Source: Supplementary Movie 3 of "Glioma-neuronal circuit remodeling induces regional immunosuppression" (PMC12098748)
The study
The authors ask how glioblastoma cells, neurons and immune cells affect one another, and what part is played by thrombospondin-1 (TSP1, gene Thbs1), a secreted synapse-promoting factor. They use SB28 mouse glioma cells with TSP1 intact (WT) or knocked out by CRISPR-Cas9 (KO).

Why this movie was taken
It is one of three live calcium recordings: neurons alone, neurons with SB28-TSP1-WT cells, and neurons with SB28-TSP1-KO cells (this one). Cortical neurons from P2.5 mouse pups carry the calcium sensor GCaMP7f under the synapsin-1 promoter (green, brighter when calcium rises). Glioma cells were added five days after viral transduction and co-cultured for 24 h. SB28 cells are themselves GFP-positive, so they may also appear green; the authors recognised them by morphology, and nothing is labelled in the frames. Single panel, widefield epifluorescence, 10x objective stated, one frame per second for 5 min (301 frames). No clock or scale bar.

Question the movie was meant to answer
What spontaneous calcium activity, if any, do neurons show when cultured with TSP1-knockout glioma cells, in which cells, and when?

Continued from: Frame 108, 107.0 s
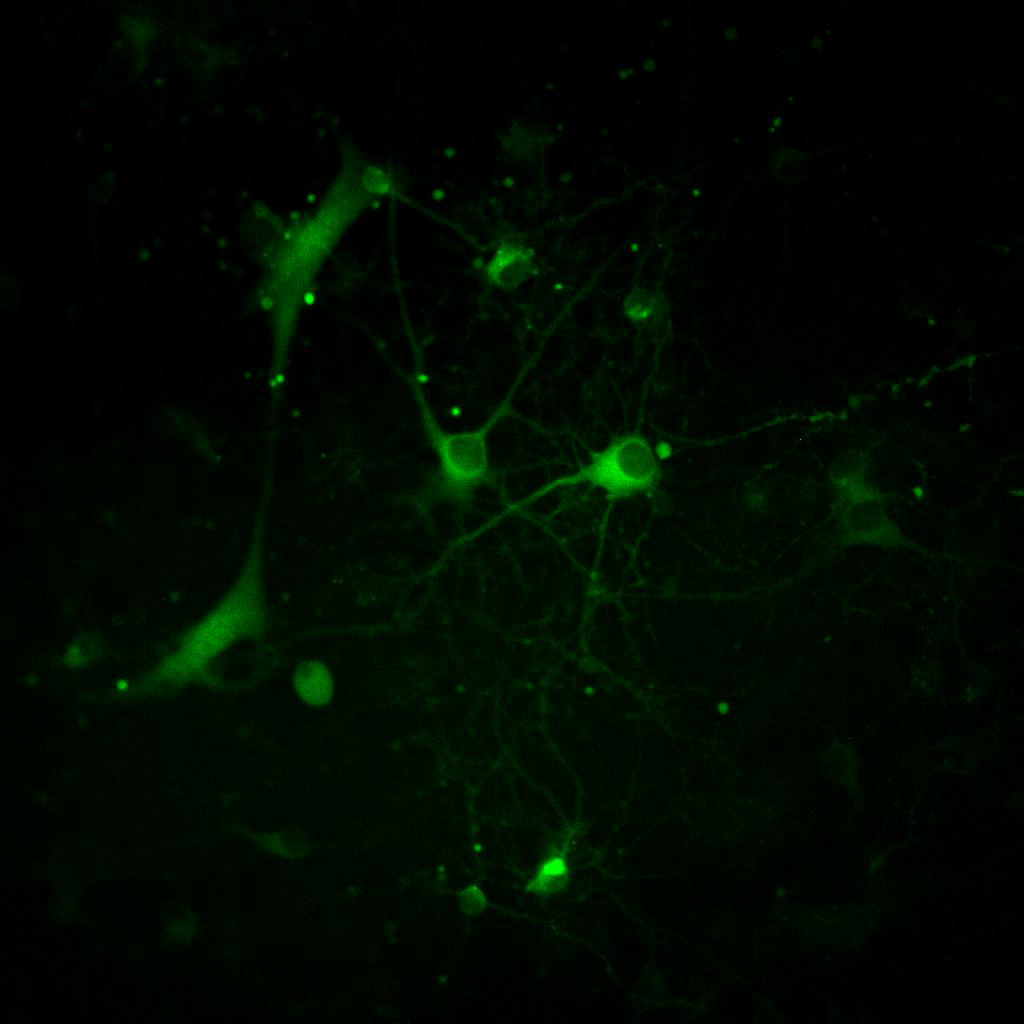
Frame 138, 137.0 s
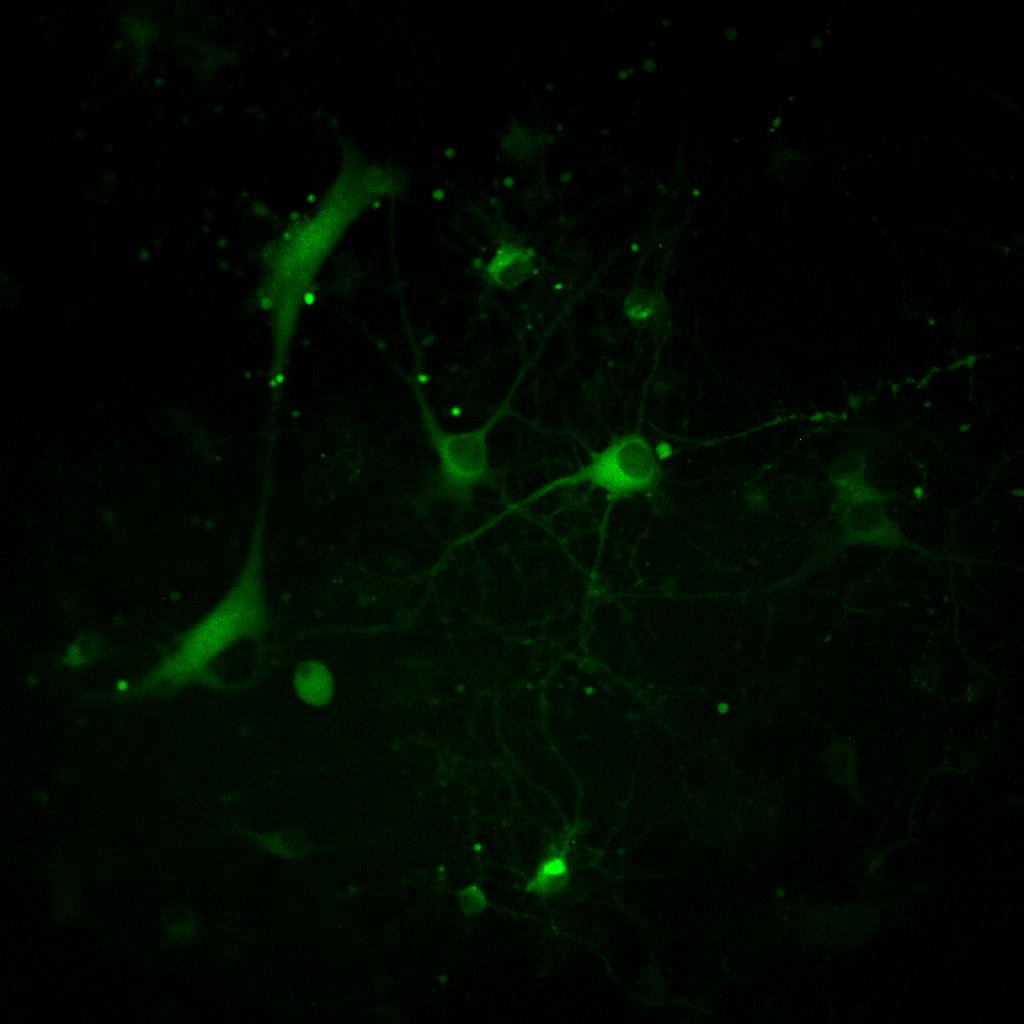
The neurons return to rest after their third burst, while the flat, glia-like cell near the culture edge raises its own slow calcium wave. The tip of this cell brightens at about 117 s. Most of the cell glows by 122 s, and at 127 s the outer end is dimming while fainter signal reaches farther toward the bright-capped neuron; by 132 s it is nearly dark. This inward sweep repeats the direction of the rises at 0–2 and 37–42 s and opposes the outward order at 50–63 s, so calcium release can start at more than one site, or be triggered from different neighbours. The broad area beside the bright-capped neuron stays dark, so a wave that starts at the tip does not pass back into it.

The wave begins about 12 s after the burst. Glutamate or ATP could link them through receptors that make IP3, but the first wave preceded a burst, so the timing may be chance.

Both central somata, the rounded cell and its process clear their calcium to near rest. The bright-capped neuron flashes weakly on its own at 122 s, and no fourth burst is seen. The spindle cells hold steady through the wave.

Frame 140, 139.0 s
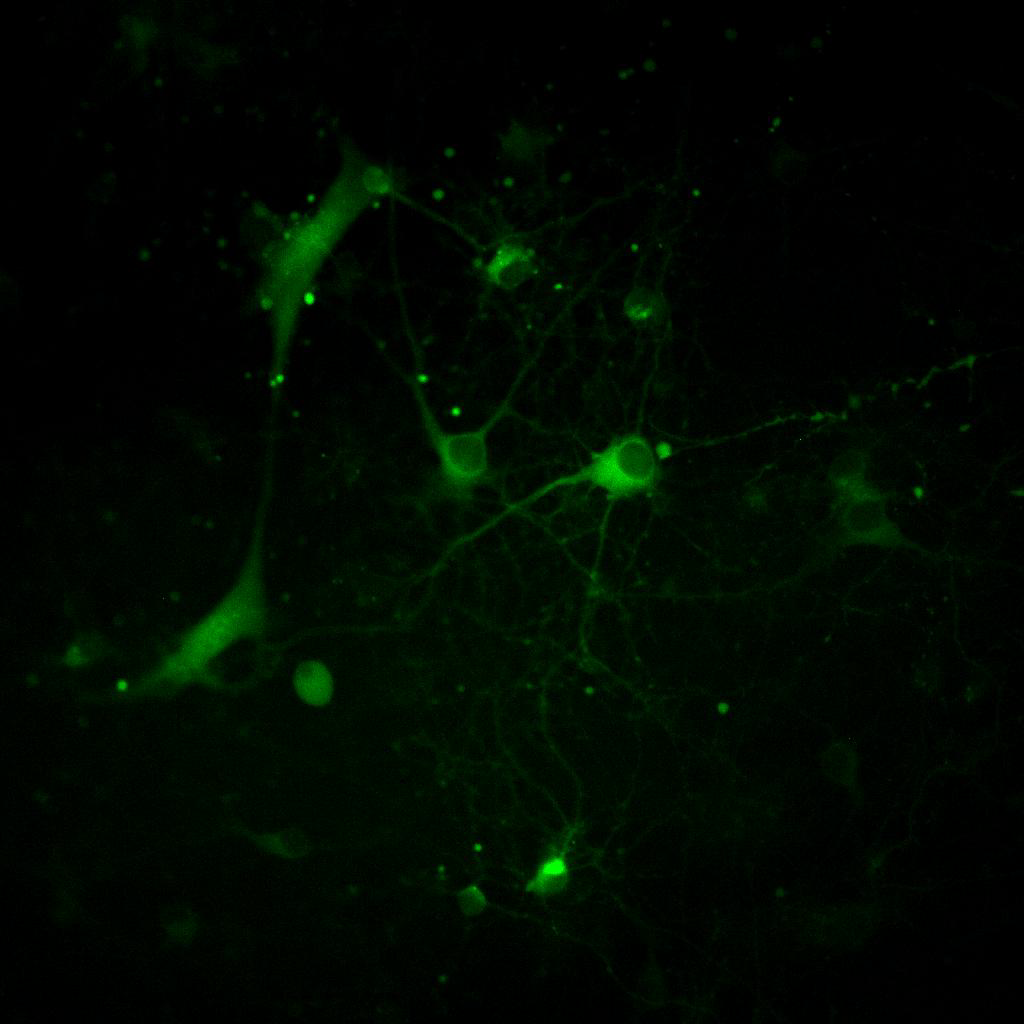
The neurons fire a fourth shared burst, about 33 s after the third. Between 137 and 138 s calcium rises in the central neurons' dendrites, more modestly in their somata, and in a wide mesh of neurites reaching past the bright-capped neuron to the culture edge. The rounded cell at the end of the upper spindle, its long process and the dim cell on that spindle's other flank join for another burst, so the same cells are probably recruited through stable connections. By 139 s the mesh has mostly dimmed, while the rounded cell and its process remain above rest.

Intervals of about 40, 62 and 33 s support irregular ignition. The branches around the bright-capped neuron show no clear rise at 137 s, which further weakens it as a fixed starting point.

The flat cell's wave ended several seconds earlier, and could have released transmitters that raised excitability, but the third burst came while that cell was dark, so such a trigger is not required. The spindle cells' own signal holds steady.

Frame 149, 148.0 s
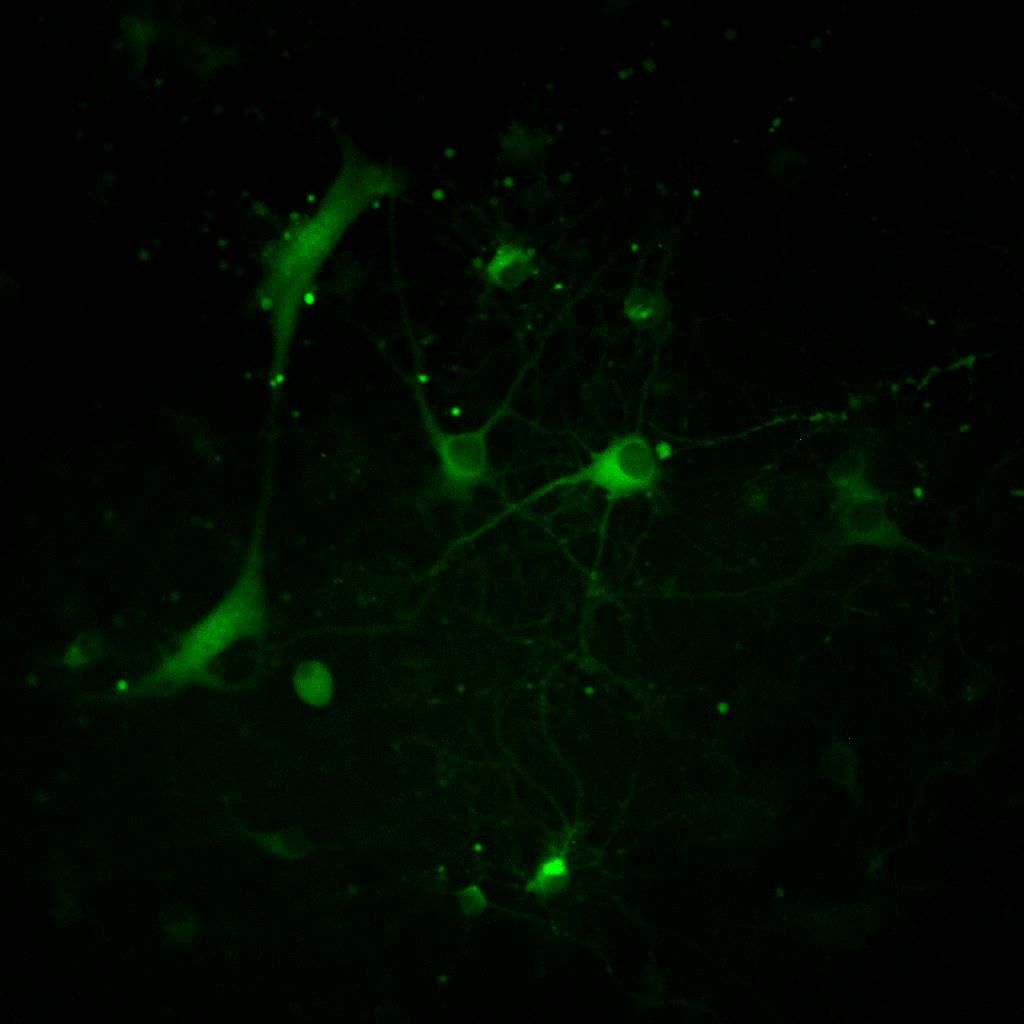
The neurons clear calcium from their fourth burst and return to rest, with no new shared burst. The rounded cell beside the upper spindle recovers gradually: its long process loses half its signal in about 1.4 s and its soma in about 2.2 s, and both are close to rest by about 146 s. The dim cell on the spindle's other flank and both central somata lose half in about a second.

The rounded soma is therefore the slowest of these cells, by roughly a factor of two. Continued firing would be expected to keep refilling the process, and the process does lead the soma, so slow somatic clearance is somewhat favoured over prolonged spiking, the two options left open at 107 s. The lead is small, however, and does not settle the matter. A large calcium load, perhaps with mitochondria taking up calcium and releasing it slowly, could lengthen the tail. The thin process has more membrane pumps and exchangers per volume.

By 148 s the central somata are near their resting level. The flat cell starts no clear new wave after this burst, and the spindle cells' signal stays constant.

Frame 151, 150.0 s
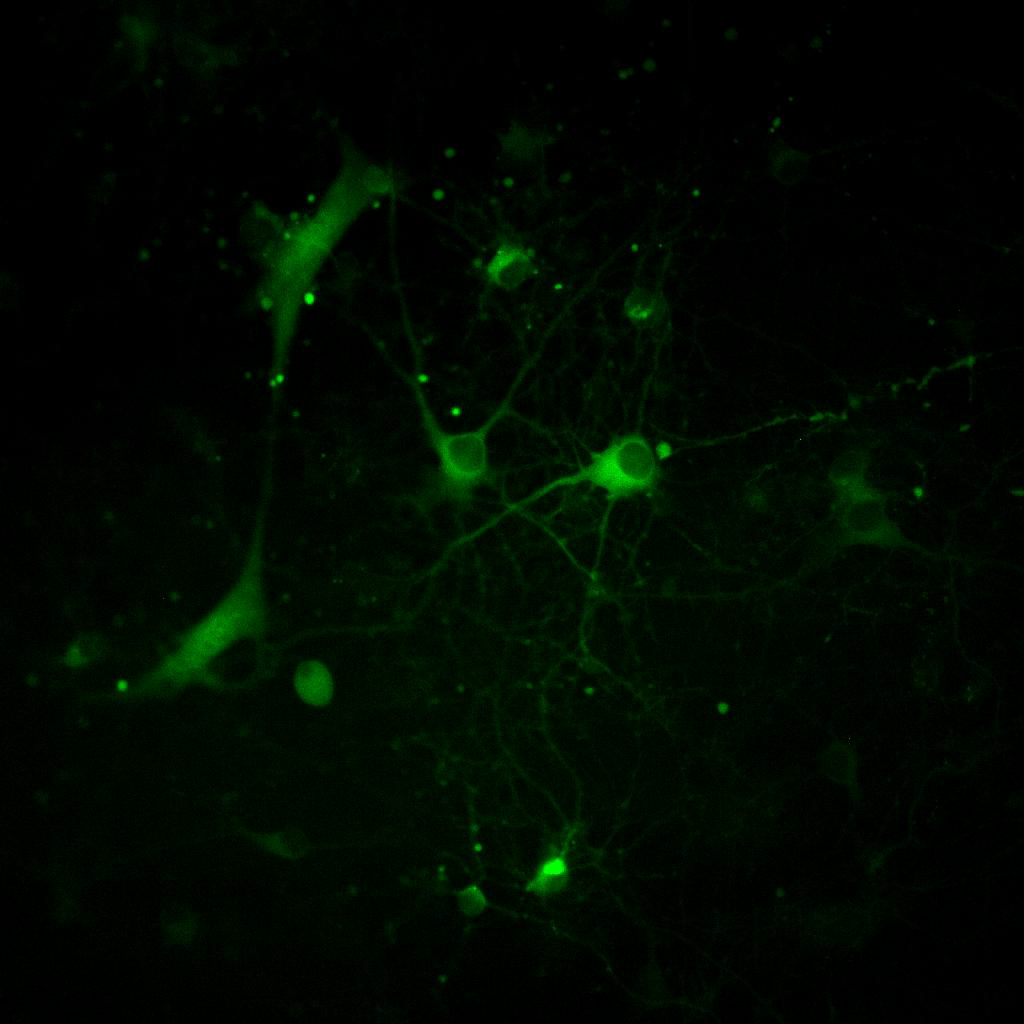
The neurons fire a fifth shared burst only about 11 s after the fourth, the shortest interval so far. Between 148 and 149 s, calcium rises together in both central neurons, their dendrites and the fine neurites reaching past the bright-capped neuron. The left central soma rises by about half, twice its response in the fourth burst, and the right by about a quarter. A dim outlying soma on the far side of the culture, silent in the fourth burst, brightens with its process, and the upper of the paired somata rises by about a tenth.

So the network can reignite well before 30 s, and slow synaptic recovery alone does not set the pace. Chance firing, or excitability left over from the previous burst, probably contributes. Most cells respond more strongly than 11 s earlier, so there is no general exhaustion. The rounded cell at the spindle's end is the exception, rising by under a fifth, while the dim cell on the other flank and its crossing process clearly join. Depression at its own inputs or a lingering afterhyperpolarization could explain that.

By 150 s the mesh is dimming but remains above its 148 s level, as calcium clears. The flat cell stays dark, so this burst needed no visible glia-like wave, and the spindle cells show no clear response.

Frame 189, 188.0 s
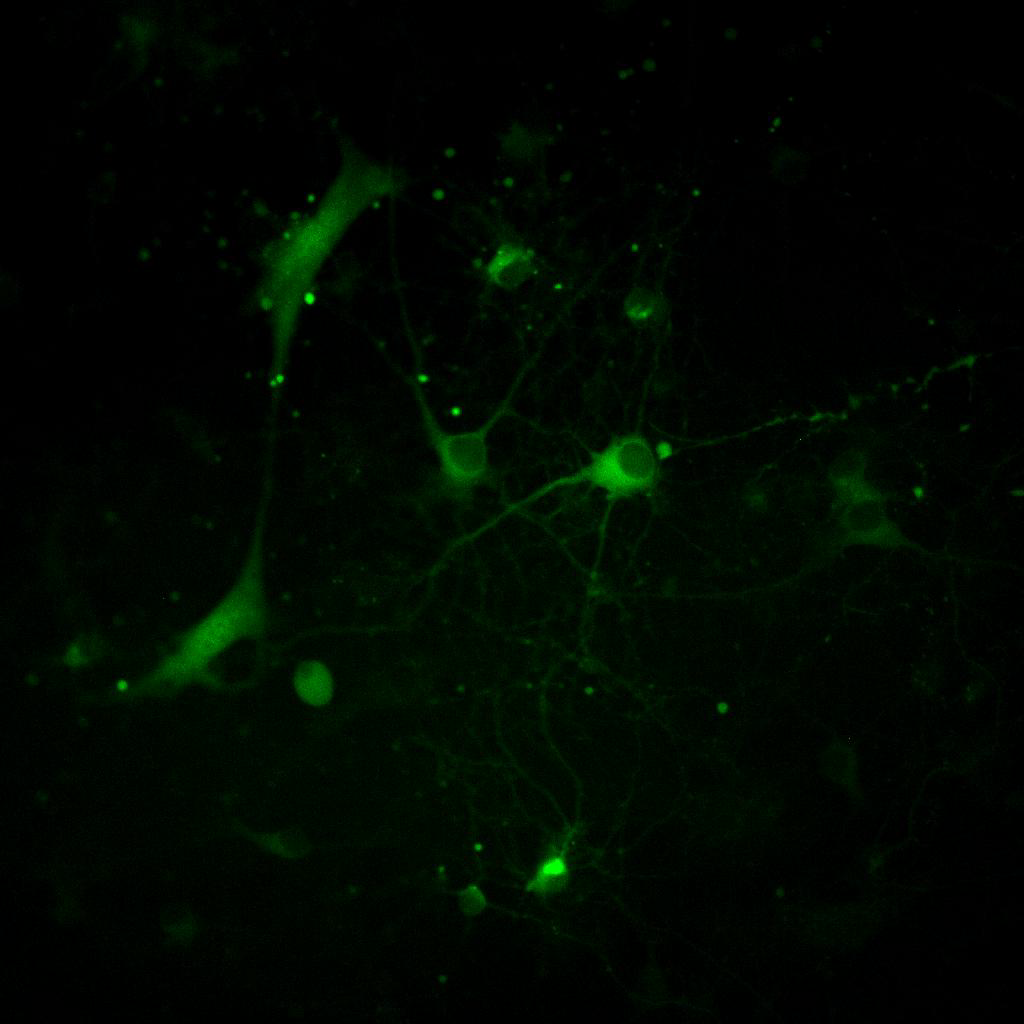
The network returns to rest after its fifth burst, while another slow calcium wave passes through the flat, glia-like cells. At 156 s this region is still dark; by 160–161 s the outer part of the broad, lobed area beside the bright-capped neuron glows. From there calcium spreads both inward, reaching the end nearest that neuron by 163 s, and outward into the flat cell near the culture edge, lit from its inner part at 164 s to its tip by 170 s. Both are nearly dark by 175 s.

The lobed area again lights before the edge cell, as at 50–63 s, but the wave starts at a different point within it. The two outlines and the pause between them make two neighbouring cells more plausible, linked by gap junctions or released ATP.

The wave appears about 11 s after the burst. Waves also followed the second and third bursts by several seconds, which is suggestive of neuron-to-glia signalling, but the first wave preceded a burst.

The neurites and the rounded cell dim, and the left central soma settles. At 183 s the right central neuron flashes weakly, by about 8%, with a smaller rise in the bright-capped neuron, and the event stays local. No sixth burst appears, so the wave evidently ignited no sustained firing. The spindle cells hold steady.

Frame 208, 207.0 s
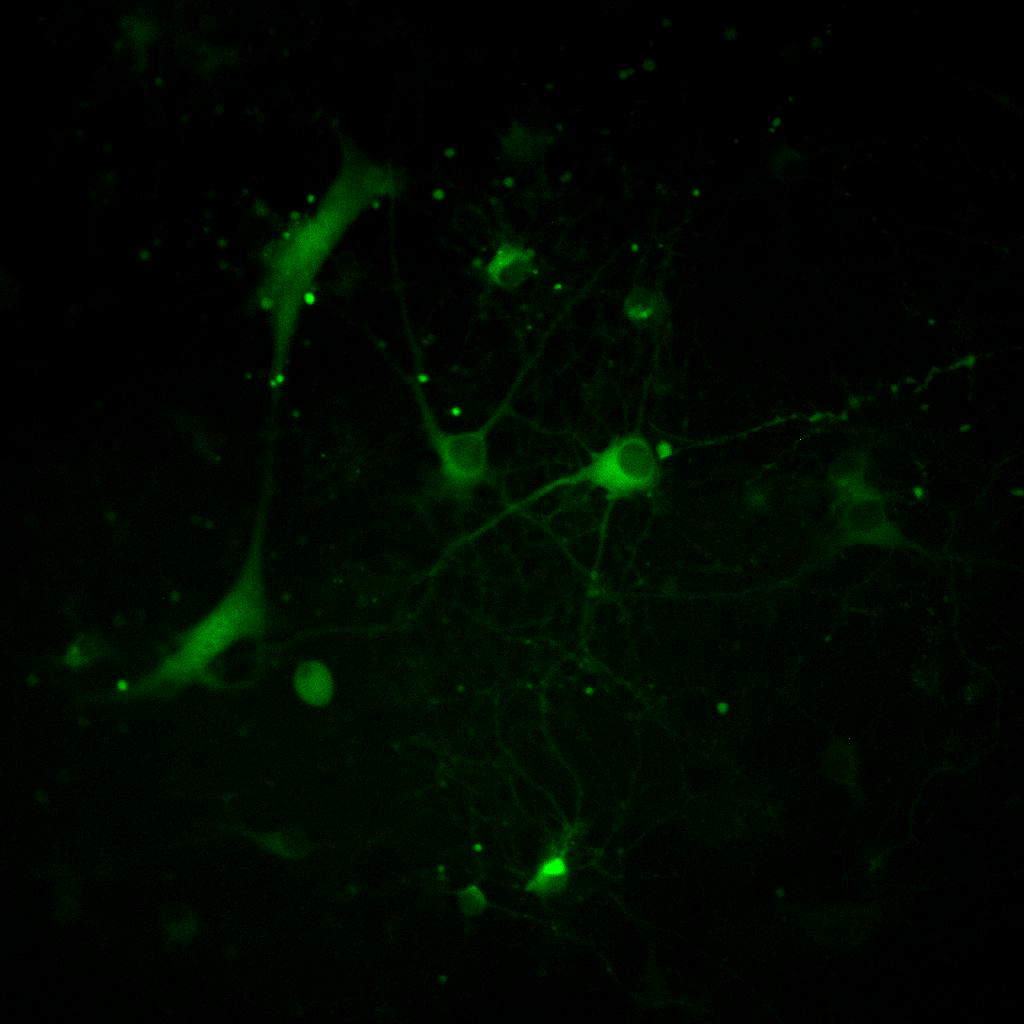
The network remains at rest, with no sixth shared burst. The left central soma and the rounded cell beside the upper spindle stay flat throughout. At 197–198 s, however, the right central neuron and its dendrites brighten by about 6–9% together with the bright-capped neuron and the neurites between them, and fade over the next few seconds. This repeats the pairing seen at 39, 49, 72, 86 and 183 s, so these two neurons probably share a connection or an input, and their joint firing usually stays contained.

The bright-capped neuron rises slightly again at 205 s, and at 207 s neither central neuron shows any sign of renewed firing.

The lull since the fifth burst is now about 58 s, close to the 62 s gap before the third. The network reignited after only 11 s earlier, so slow recovery alone is unlikely to explain this silence; probably too few neurons have fired together to recruit the rest, as the failed spread at 197 s suggests. The flat cells start no clear new wave, and the spindle cells' signal stays constant.

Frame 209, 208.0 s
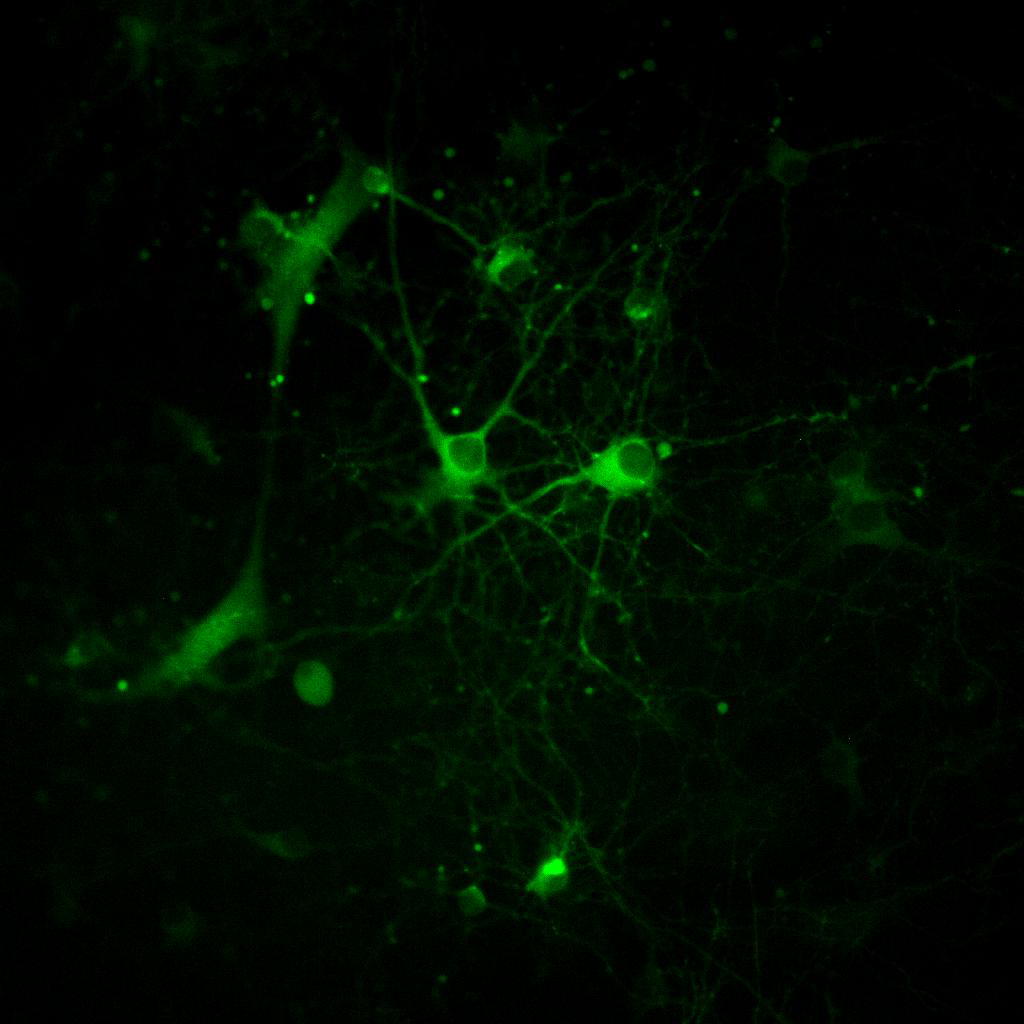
The neurons fire a sixth shared burst about 59 s after the fifth, ending the lull. Between 207 and 208 s calcium jumps in the central neurons, by about 90% in the left soma and a quarter in the right, and through their dendrites and a dense mesh reaching past the bright-capped neuron to the culture edge. The rounded cell at the upper spindle's end, its long process, the dim cell on the other flank, the small elongated cell and an outlying soma with its branches all join.

The rounded cell more than doubles its signal, against under a fifth in the fifth burst, which followed only 11 s of rest. Longer rest may have let its input synapses refill their releasable vesicles. Across the network the large bursts have tended to follow long rests, but the fifth was stronger than the fourth despite its shorter rest, so the link is loose.

Recruitment is incomplete: of the paired somata beyond the right central neuron, the upper rises by about a seventh, perhaps partly from neurites crossing it, and the lower does not change. The spindle cells' own signal, where no neurite crosses it, changes by less than 2%, so they show no evident calcium response. The flat cells stay dark, so no visible glia-like wave ignited this burst.

